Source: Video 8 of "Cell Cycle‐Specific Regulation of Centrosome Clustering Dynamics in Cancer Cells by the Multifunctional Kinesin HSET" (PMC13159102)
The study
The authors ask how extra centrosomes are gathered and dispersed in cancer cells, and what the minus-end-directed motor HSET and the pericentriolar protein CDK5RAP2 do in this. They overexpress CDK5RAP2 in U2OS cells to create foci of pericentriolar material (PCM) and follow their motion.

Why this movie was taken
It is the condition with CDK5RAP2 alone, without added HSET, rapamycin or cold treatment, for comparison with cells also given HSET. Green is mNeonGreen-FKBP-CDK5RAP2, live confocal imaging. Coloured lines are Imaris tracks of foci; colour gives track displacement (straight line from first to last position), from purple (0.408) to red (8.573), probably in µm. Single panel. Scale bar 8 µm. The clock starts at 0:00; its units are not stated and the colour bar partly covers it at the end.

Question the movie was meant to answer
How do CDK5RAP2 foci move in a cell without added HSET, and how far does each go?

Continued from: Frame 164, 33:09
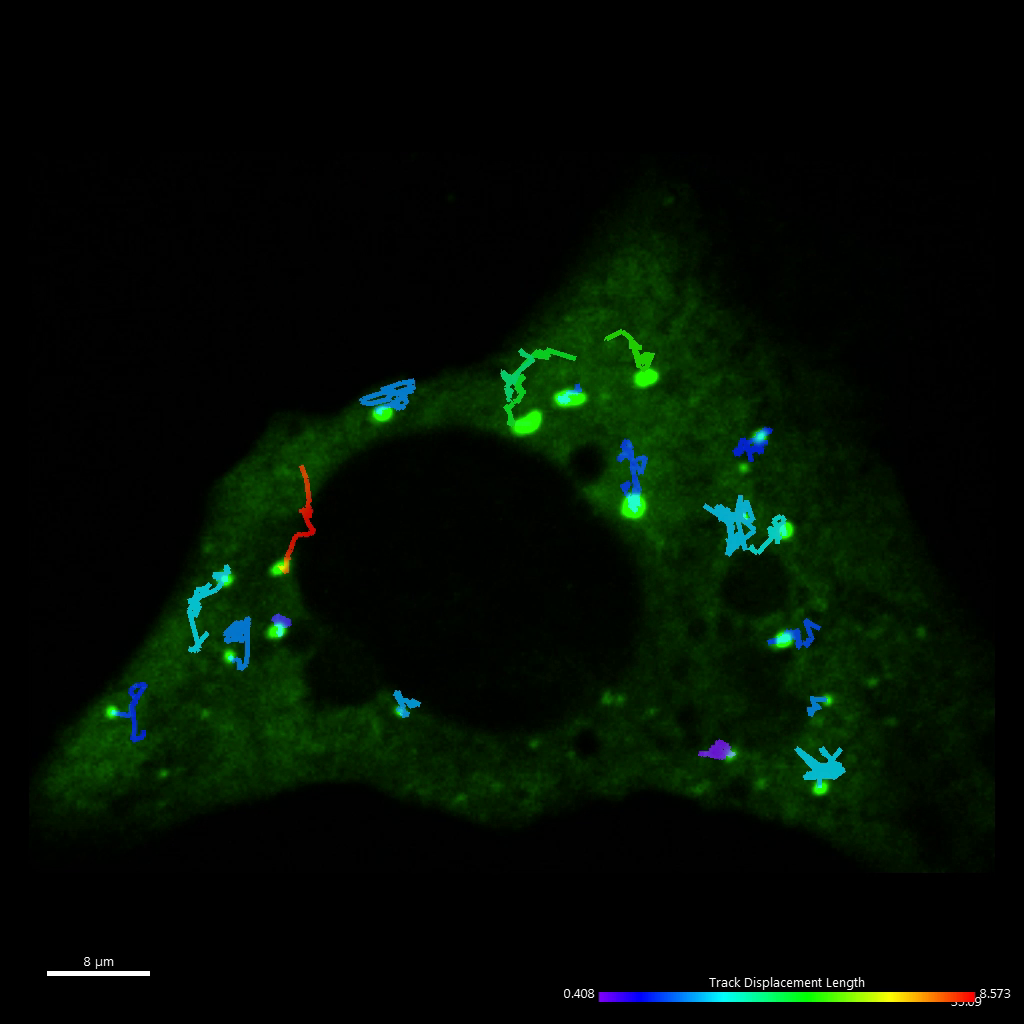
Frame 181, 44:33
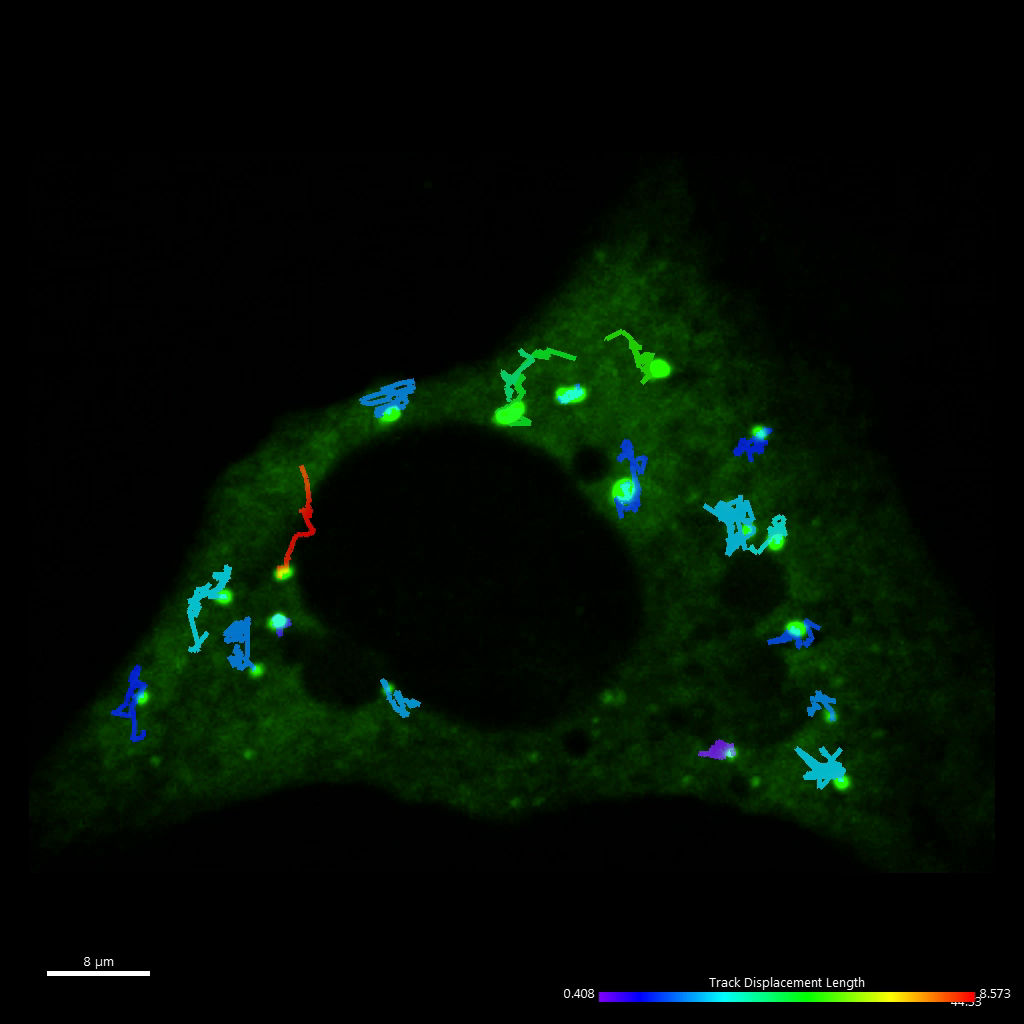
The CDK5RAP2 foci now spread apart within the row near the protrusion. The rod slides about 2.5 µm along the nuclear edge by 40:08, tilting steeply, then returns partway, so its gap to the oval opens from 3.8 to about 5.6 and then 5 µm. The outermost focus shifts about 1.1 µm the other way, and the ends of the row go from about 10 to 12 µm apart. Two drawn paths in the row begin only about 3 µm apart, but that is not a simple measure of dispersal: the rod also contains a second focus that started about 7 µm from the outermost one. Microtubule pushing or plus-end-directed motors outweighing dynein and endogenous HSET could explain the spreading, but independent wandering could too.

Beyond the nucleus, the small focus closes from about 5 to 1.6 µm of its brighter neighbour by 41:14, then backs off without merging, as on the first pass. The far-margin focus travels 4 µm and partly reverses. The strongly directed focus stays put, so its travel was a finite episode rather than sustained transport.

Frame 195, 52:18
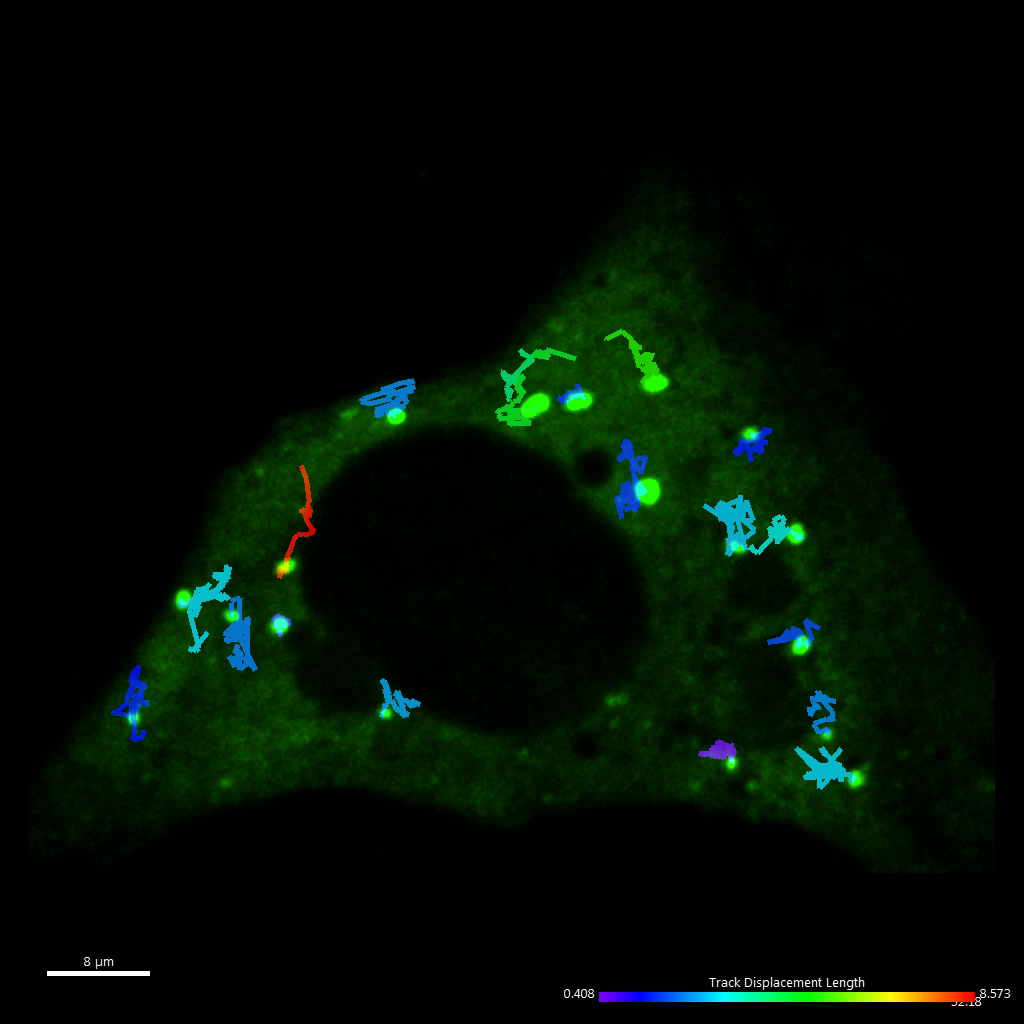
CDK5RAP2 foci can be brought several micrometres together and still part. Across the nucleus from the largest focus, two foci start over 6 µm apart; the smaller one runs about 4 µm toward the other between roughly 45:40 and 47:19, largely back along a strip its track already covers. They touch by 48:26 and still touch at 49:32. By 51:12 the brighter one has run about 3.5 µm to the cell margin, leaving a 4 µm gap. This is the pull-apart from the first pass, now seen with its approach, and it again fits opposing motors or microtubule pushes overcoming weak adhesion.

The row near the protrusion contracts from about 12 to 9.5 µm, mainly because the rod returns toward the oval, so its spreading was not a lasting outward bias. Beyond the nucleus, another pair separates from about 2.3 to almost 5 µm, and the largest focus shifts nearly 2 µm away from the nucleus. Simultaneous opposite movements again give no shared gathering point.

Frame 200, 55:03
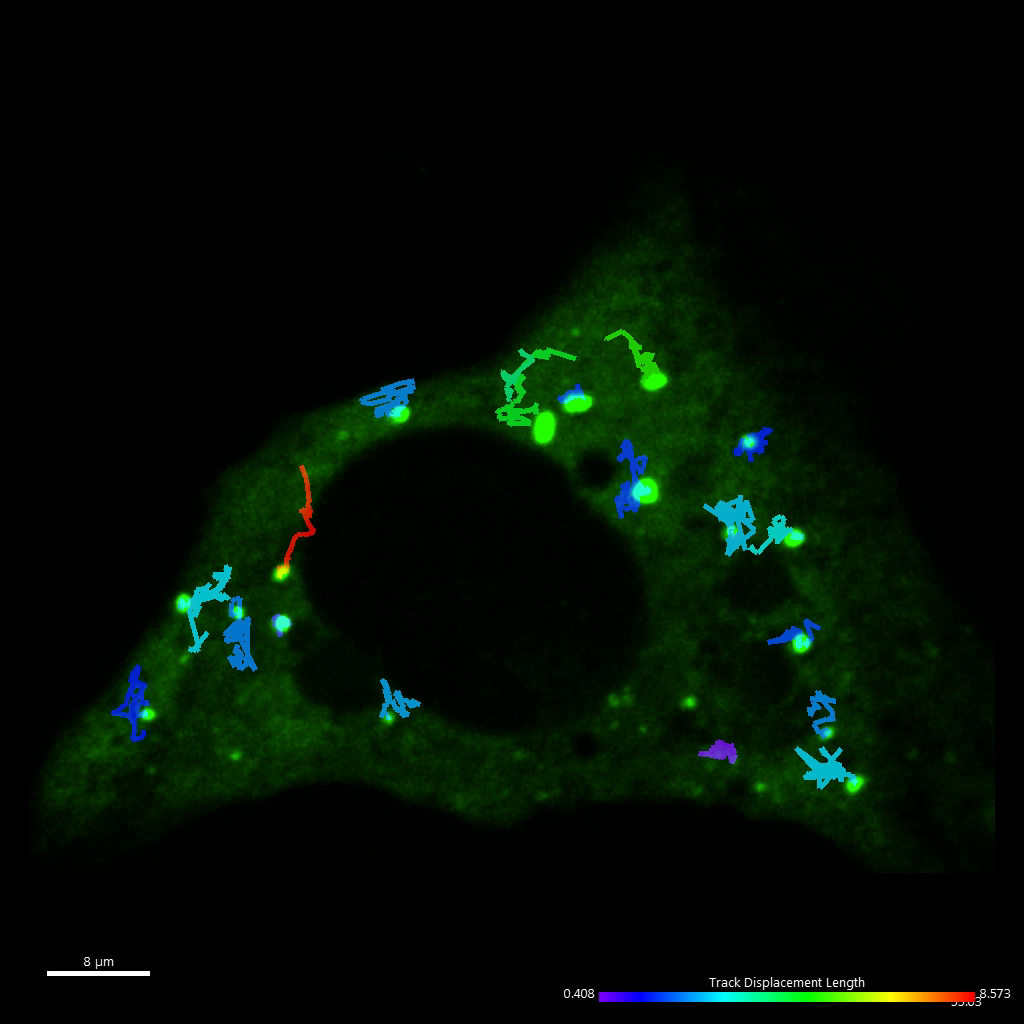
The least-displaced CDK5RAP2 focus in the set apparently makes one of the longest single runs. The focus with the lowest score (0.408) first moves about 1 µm back onto its earlier ground, then is lost from its place after about 53:58. By 54:31 a similarly bright focus, with no track drawn to it, lies almost 6 µm nearer the nucleus, and it is still there at 55:03 while the old site stays empty. This is the inward run from the first pass. If it is one focus carried by dynein or endogenous HSET, its track ended before the jump and the score misses it; a focus leaving and another entering the focal plane remains possible, so low scores do not always mean confinement.

Near the protrusion, the rod swings upright and steps about 1.4 µm toward the nucleus in the last image, yet stays about 3.2 µm from the oval, suggesting a local push or pull on the rod. Beyond the nucleus, a pair closes from about 4.6 to 4 µm, then reopens. The foci that pulled apart at the margin stay apart, and most others barely move, leaving the population dispersed around the nucleus.

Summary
Overexpressed CDK5RAP2 forms about twenty or more foci in this probably interphase U2OS cell, alongside a diffuse cytoplasmic pool. The same sequence is shown twice, the second time with tracks. The foci start dispersed (0:00) and remain so around the nucleus (55:03).

Most wander locally with occasional quick runs and reversals. One advances along the nuclear margin in steps, angles outward, then stalls. The largest runs about 4 µm along the nuclear flank around 24:00 and stays near there, about 3.5 µm from where it began. Some foci join: a small one merges into the largest by 11:04, and two form a lobed rod by about 16:00. Others touch and part (48:00–51:28).

Microtubules, dynein, endogenous HSET and plus-end-directed motors could supply opposing forces, but the movie labels none of them. In interphase cells without centrioles, small CDK5RAP2 clusters also move randomly along microtubules, meeting without coalescing, and those movements need dynein (PMC9307276). Cytoplasmic flow and diffusion may contribute. The nucleus moves only about 1 µm, so whole-cell drift cannot explain the longer runs. A new image appears only about once a minute, so speeds within runs are unknown.

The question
In this CDK5RAP2-alone cell, the foci move independently and mostly reversibly, with no lasting gathering point (0:00, 23:15, 51:28). Most tracks are scored at about 1–3 µm, those in the row near the protrusion at about 4–5 µm, and one on the nuclear margin at 8.573. That last path measures about 8 µm against the scale bar, so the units are almost certainly µm.

The scores need care. The largest focus's track begins on the small focus it absorbed (about 8:00), so its score, near 2, understates its own 3.5 µm. Other foci shuttle back along the same strip, which net displacement hides. The lowest score, 0.408, may miss an inward run of almost 6 µm at 54:31.

In the paper's companion cell with HSET coupled by rapamycin, most foci have converged on one hub by about an hour; nothing like that happens here. One cell per condition and one apparent optical plane still limit what can be said about HSET.

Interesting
1. *Joined foci keep their lobes.* The rod and oval stay elongated for most of the movie (23:15–55:03), suggesting gel-like, partly joined bodies. Confidence is moderate, because tumbling, overlap in depth and saturated signal confuse their shape. FRAP, fast 3D imaging and a centrin marker would test stiffness and whether each lobe holds a centriole.

2. *Touching foci can be pulled apart.* A pair touching at 48:26–49:32 is 4 µm apart by 51:12. Weak adhesion may lose to a microtubule push or motor. I am fairly sure of the separation, less sure of true contact or cause. Microtubule co-imaging, nocodazole and kinesin-1 or dynein inhibition could separate these.

3. *The foci slowly enlarge.* Their total bright area rises by about a third, from roughly 26 to 35 µm², mostly after about 18:00, and many single foci grow while the diffuse pool does not brighten. They may be recruiting CDK5RAP2 from the cytoplasm. I am confident of the rise, less so of the cause, since a slow focus shift could contribute. Unsaturated 3D stacks and FRAP of the diffuse pool would test this.

